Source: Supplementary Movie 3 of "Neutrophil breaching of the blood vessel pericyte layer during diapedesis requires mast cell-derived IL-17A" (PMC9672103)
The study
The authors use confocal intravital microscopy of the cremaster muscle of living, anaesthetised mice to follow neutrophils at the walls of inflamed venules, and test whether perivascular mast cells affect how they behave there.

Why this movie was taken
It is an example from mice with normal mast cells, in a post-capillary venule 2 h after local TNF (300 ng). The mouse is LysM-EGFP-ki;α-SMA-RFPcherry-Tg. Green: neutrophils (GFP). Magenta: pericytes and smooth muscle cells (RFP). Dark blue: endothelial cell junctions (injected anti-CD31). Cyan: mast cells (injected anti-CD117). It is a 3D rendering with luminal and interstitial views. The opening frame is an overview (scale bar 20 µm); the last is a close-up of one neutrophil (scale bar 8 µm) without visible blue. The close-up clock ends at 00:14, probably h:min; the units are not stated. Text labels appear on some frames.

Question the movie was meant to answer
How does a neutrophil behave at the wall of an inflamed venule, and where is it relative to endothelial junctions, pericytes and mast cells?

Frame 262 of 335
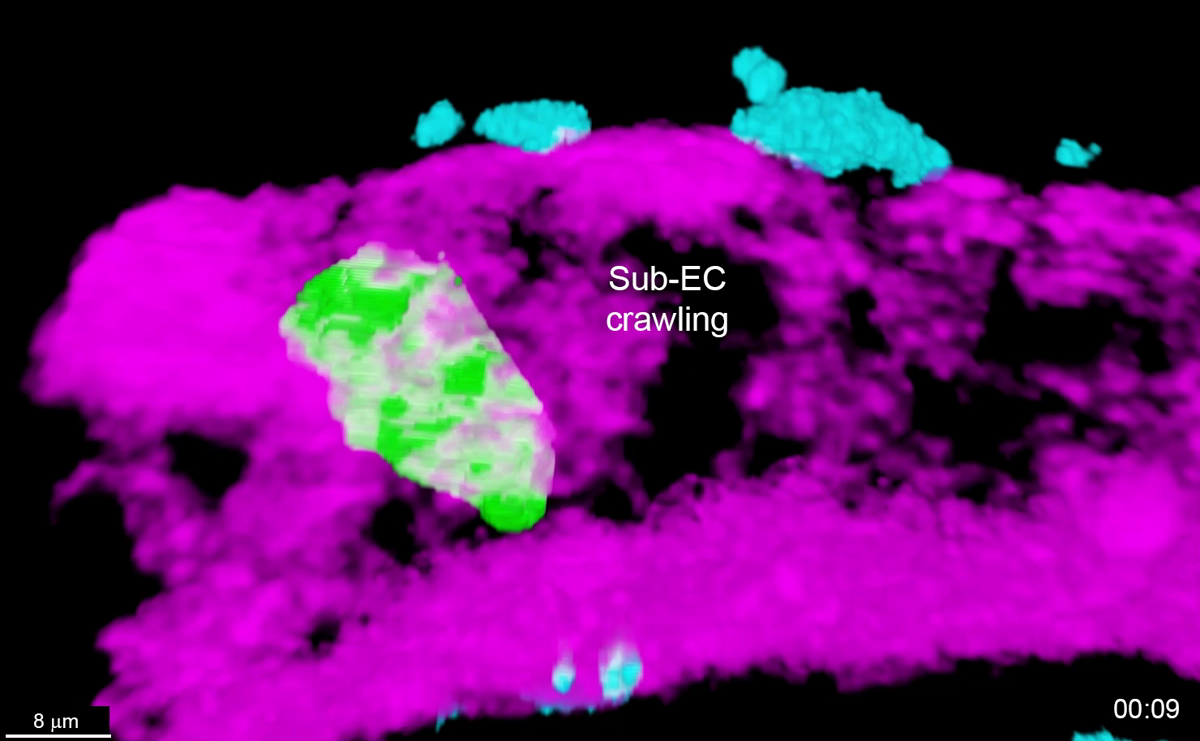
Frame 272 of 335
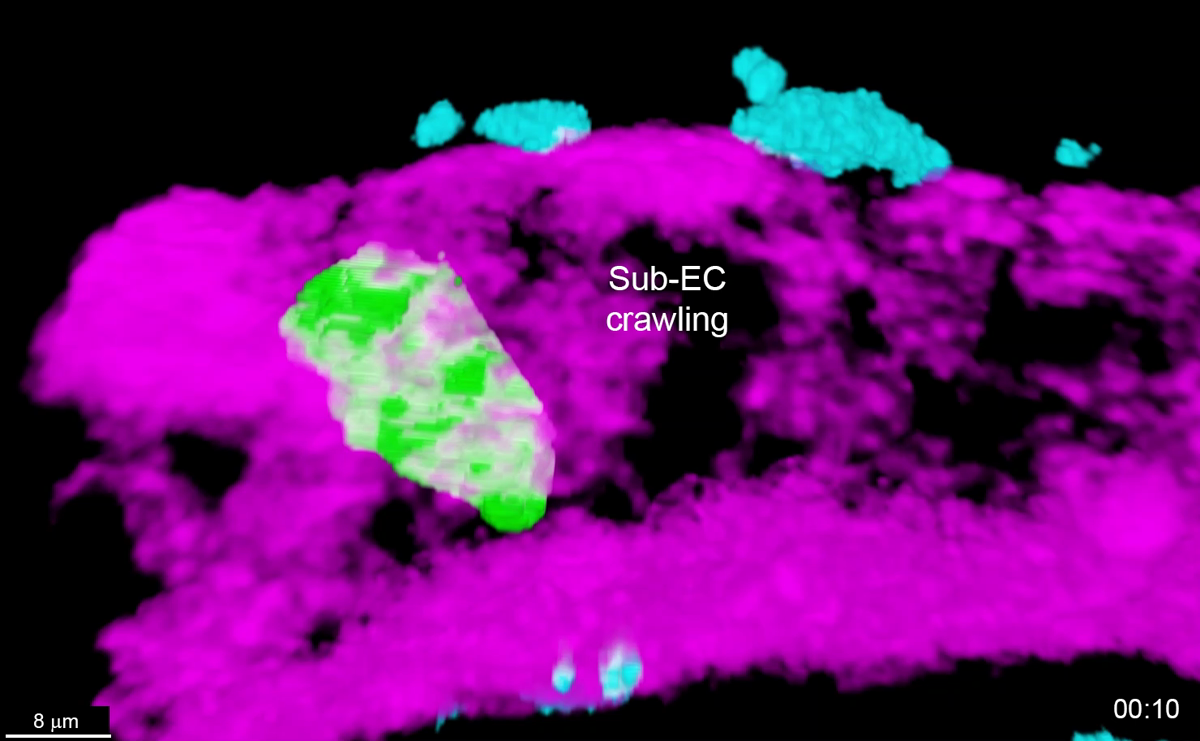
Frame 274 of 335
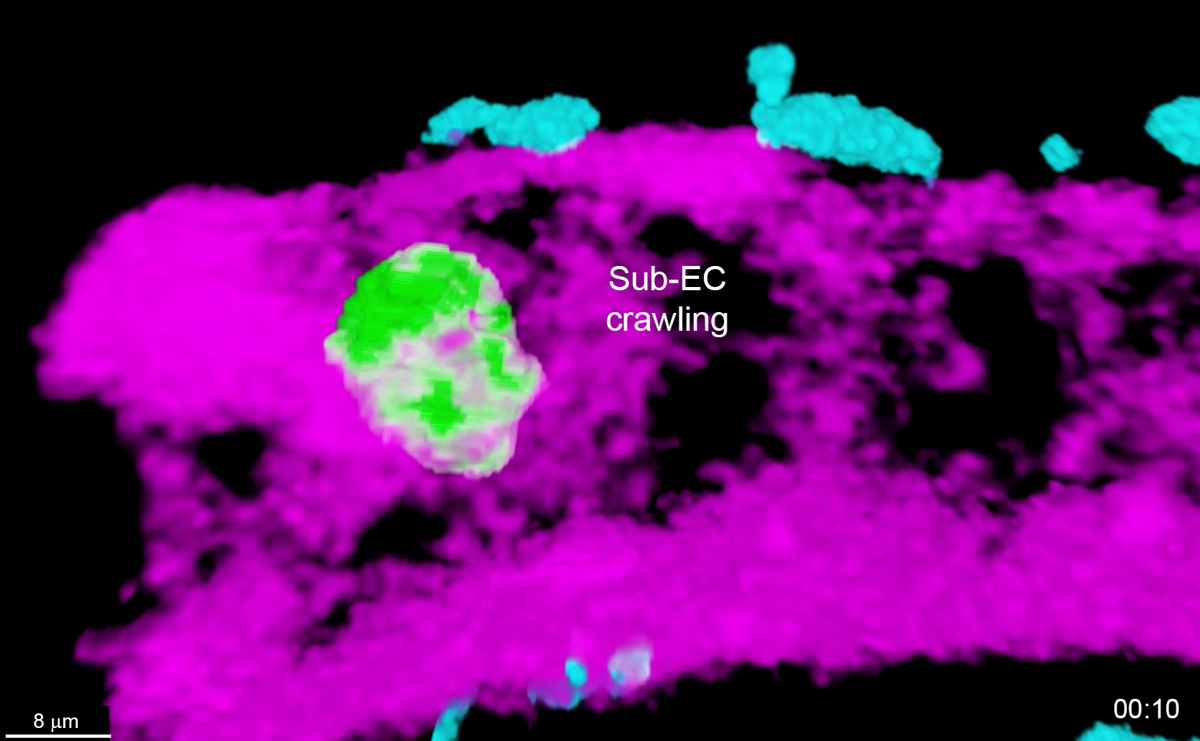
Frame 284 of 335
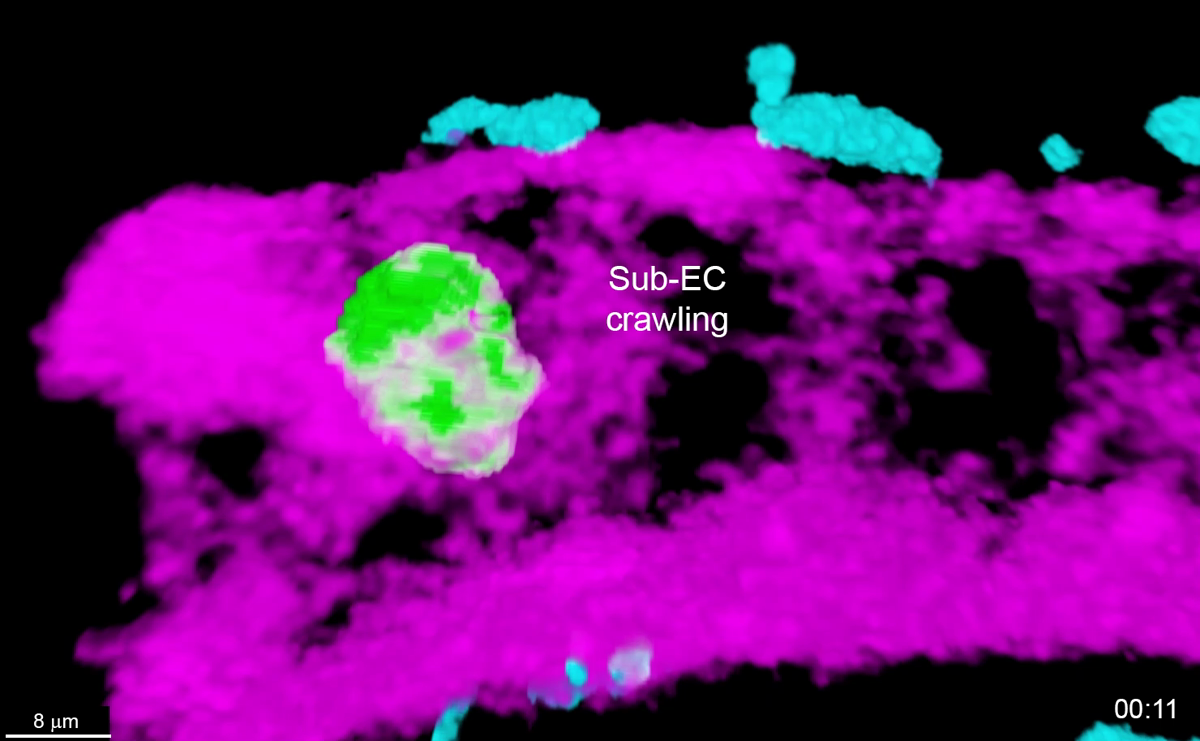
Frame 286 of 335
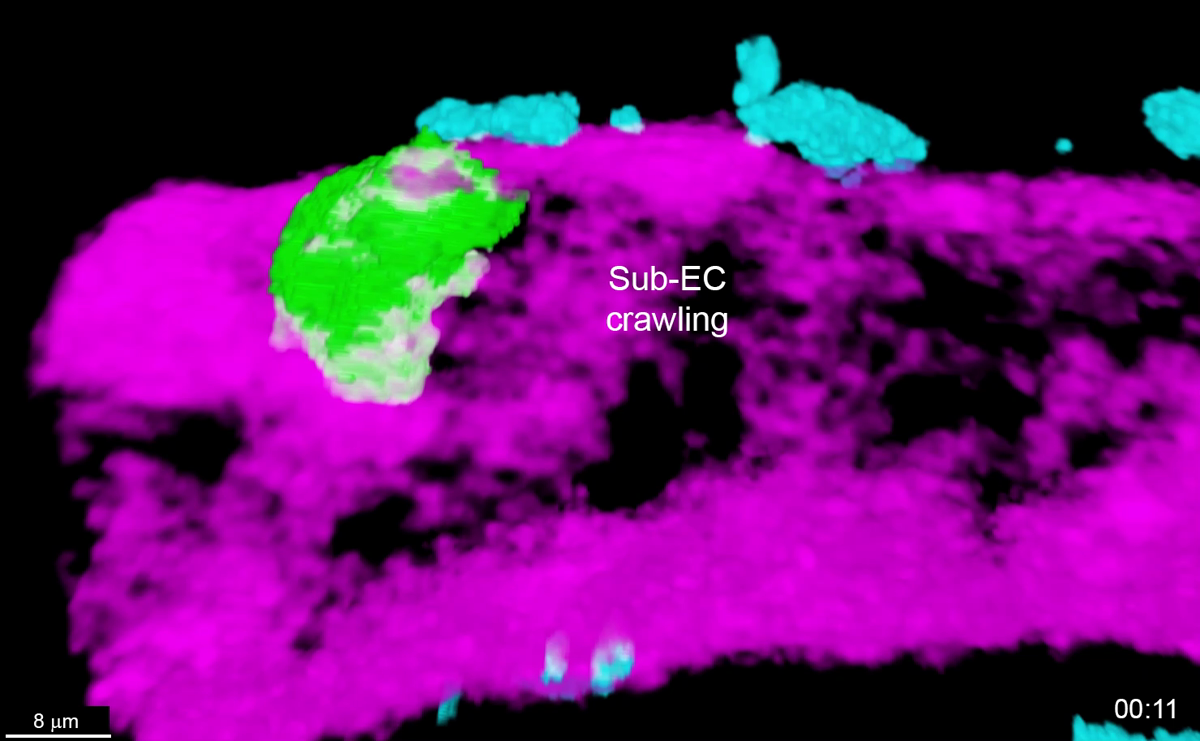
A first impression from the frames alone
The neutrophil follows the margin of one bright pericyte and exits in the seam between two, where the circled mast cell also sits. Seen: frame 197, before RFP was boosted, shows two separate strong RFP patches, one near the branch end and one at the wall edge. From 257 to 291 the neutrophil's flank borders or overlaps the first patch. The cell emerges (308, 320) between the two patches, and the circled mast cell lies over the same interval. Inference: a border between two pericytes, not the mast cell, could be the track and the exit. Alternatively, mast cells may sit at such seams, so both cues coincide. In earlier work neutrophils crawl along pericyte processes to gaps. This offers a structural rival to mast-cell guidance that the notes do not consider.

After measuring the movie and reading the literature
Neutrophil leaves between two bright pericyte patches
One tracked neutrophil left the vessel between two bright pericyte patches and beside a mast cell, but it did not follow the edge of a patch, and tests in other movies did not show that exits or mast cells favour the spaces between patches.

A neutrophil that has crossed the endothelium must still pass the pericyte sheath. The first reader proposed that this cell followed the edge of one bright pericyte and left in the seam between two, where the circled mast cell also sits.

The test that would decide this, single-pericyte labelling, cannot be run here: all pericytes share one colour, shown in projection and boosted to saturation. The tests that can be run mostly came out against the claim. The cell did not follow a margin. It approached the branch-end patch obliquely, with under 2% of its area within 3 um until frame 296, then moved away to exit. In Movie 2, none of 13 marked exits falls on a bright patch, but 76-82% of the wall is off-patch anyway and the difference is not significant; in mast-cell-deficient Movie 6 (7 exits) nothing is stable across thresholds. Mast cells in Movie 2 lie no nearer to patches than random wall points (11 pieces, p 0.78-0.93), which gives no support to the idea that mast cells mark seams.

What is seen is narrower. In 1 of 1 tracked cells, the exit lies between two bright patches, 5-6 um from each and touching the mast cell in projection. A dim stretch of pericyte signal was present there from 00:05 to 00:08, before the cell arrived. It was the dimmest rim point in four of six time points, but later the dimmest point was elsewhere, and about a quarter of random windows as wide as the cell would have covered the minimum. The match is suggestive at most. The patches may be thick cell bodies rather than whole pericytes.

The same kind of randomisation finds Movie 2 exits nearer mast cells than expected (median 8.3 against 20.9 um, one-sided p=0.035), in line with the paper, although five of 13 are marked as more than 20 um away. Proximity does not show guidance.

The route itself is established. A review describes neutrophils crawling on pericyte processes to gaps between adjacent pericytes in this reporter strain, and fixed cremaster tissue shows neutrophils in enlarged gaps. The source paper cites the gap work, shows this cell in Fig. 1g, and draws exit through a gap beside a mast cell in Fig. 7. Mast-cell loss and anti-IL-17A data argue against a border acting alone, but gap use and mast-cell bias are compatible. Cause remains untested here. I score this as one unremarkable example of a known behaviour.

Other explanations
1) Mast-cell-directed exit, pericyte structure incidental (about 30%). For: exit touches the circled mast cell; in Movie 2 exits are nearer mast cells than random wall positions (13 exits, median 8.3 v 20.9 um, one-sided p=0.035; 7 of 13 v 29% within 10 um, p=0.054); paper reports longer, less straight paths and fewer exits without mast cells or with anti-IL-17A. Against: 5 of 13 Movie 2 exits are marked by the authors as >20 um from a mast cell; proximity does not show guidance, and gap use and mast-cell bias can both hold.
2) Display artefact or chance (about 20%): patches are thick RFP-rich bodies and 'between' is most of the wall. For: 76-82% of random Movie 2 wall points are off-patch; patches merge on boosting; 24-27% window chance. Against: the dim stretch persists in four time points.
3) Mast cells sit at seams, so cues coincide: not supported in the one movie tested. 11 mast-cell pieces in Movie 2 lie median 12.7-14.7 um from patches v 13.1-16.5 um for random wall, p 0.78-0.93. Low power; pieces are not all whole cells.
4) Border alone, mast cell irrelevant: not excluded for this cell, disfavoured generally by the mast-cell-loss data.

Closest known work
PMC6530229 (review; opened by search terms) is nearest: it summarises Proebstl et al. in the same type of reporter mouse - crawling on pericyte processes until gaps between adjacent pericytes, preference for ICAM-1/CXCL1-rich gaps, and (from other work) no passage through pericyte bodies. Same: the claimed route. Differs: no mast-cell co-location in the passages read.
PMC3448630 (opened by search terms): PMNs use pericyte gaps that enlarge in inflamed cremaster (9.70 to 16.98 um2). Differs: fixed tissue, mainly IL-1beta, no mast-cell passage returned.
PMC9672103 (source, opened): mast-cell-directed exit, gap use only in the model figure and citation.
Proebstl original, tried as PMC3409501: not available.
PMC6303217 and PMC13700212: abstracts only; the latter proposes a related macrophage/low-pericyte-coverage idea in retina.
Left as new: only a joint measurement of exit, mast cell and pericyte border, which this movie cannot supply.

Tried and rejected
Exit v bright-patch test, three thresholds. Movie 2: 0 of 13 exits on a patch v 18-24% expected (p 0.055-0.159); mean distance not smaller but larger (15.7-17.8 v 11.0-14.4 um; p 0.12-0.35); 3 of 13 within 5 um of a patch v 13-14% (p 0.45-0.56). Movie 6: mean distance p 0.33-0.70; on-patch 2 of 7 at the lowest threshold and 0 of 7 at the others, none differing from chance; 0-5 um flank excess nominal only at the strictest threshold (3/7 v 6%, p 0.011; 0.10 and 0.88 at the others), rejected as threshold-dependent. Mast cell v patch in Movie 2: null. Notch v random windows: 24-27% chance at best, so my first claim that the cell exits at the darkest point was narrowed. Limits: hand-drawn walls and circles, accumulated exits, mast cells hiding RFP, few events, no correction for multiple tests. First masks in frames 226, 238, 274 included a stray fragment, replaced in a check. One script failed; a 117 px cross-correlation shift at frame 320 was discarded.

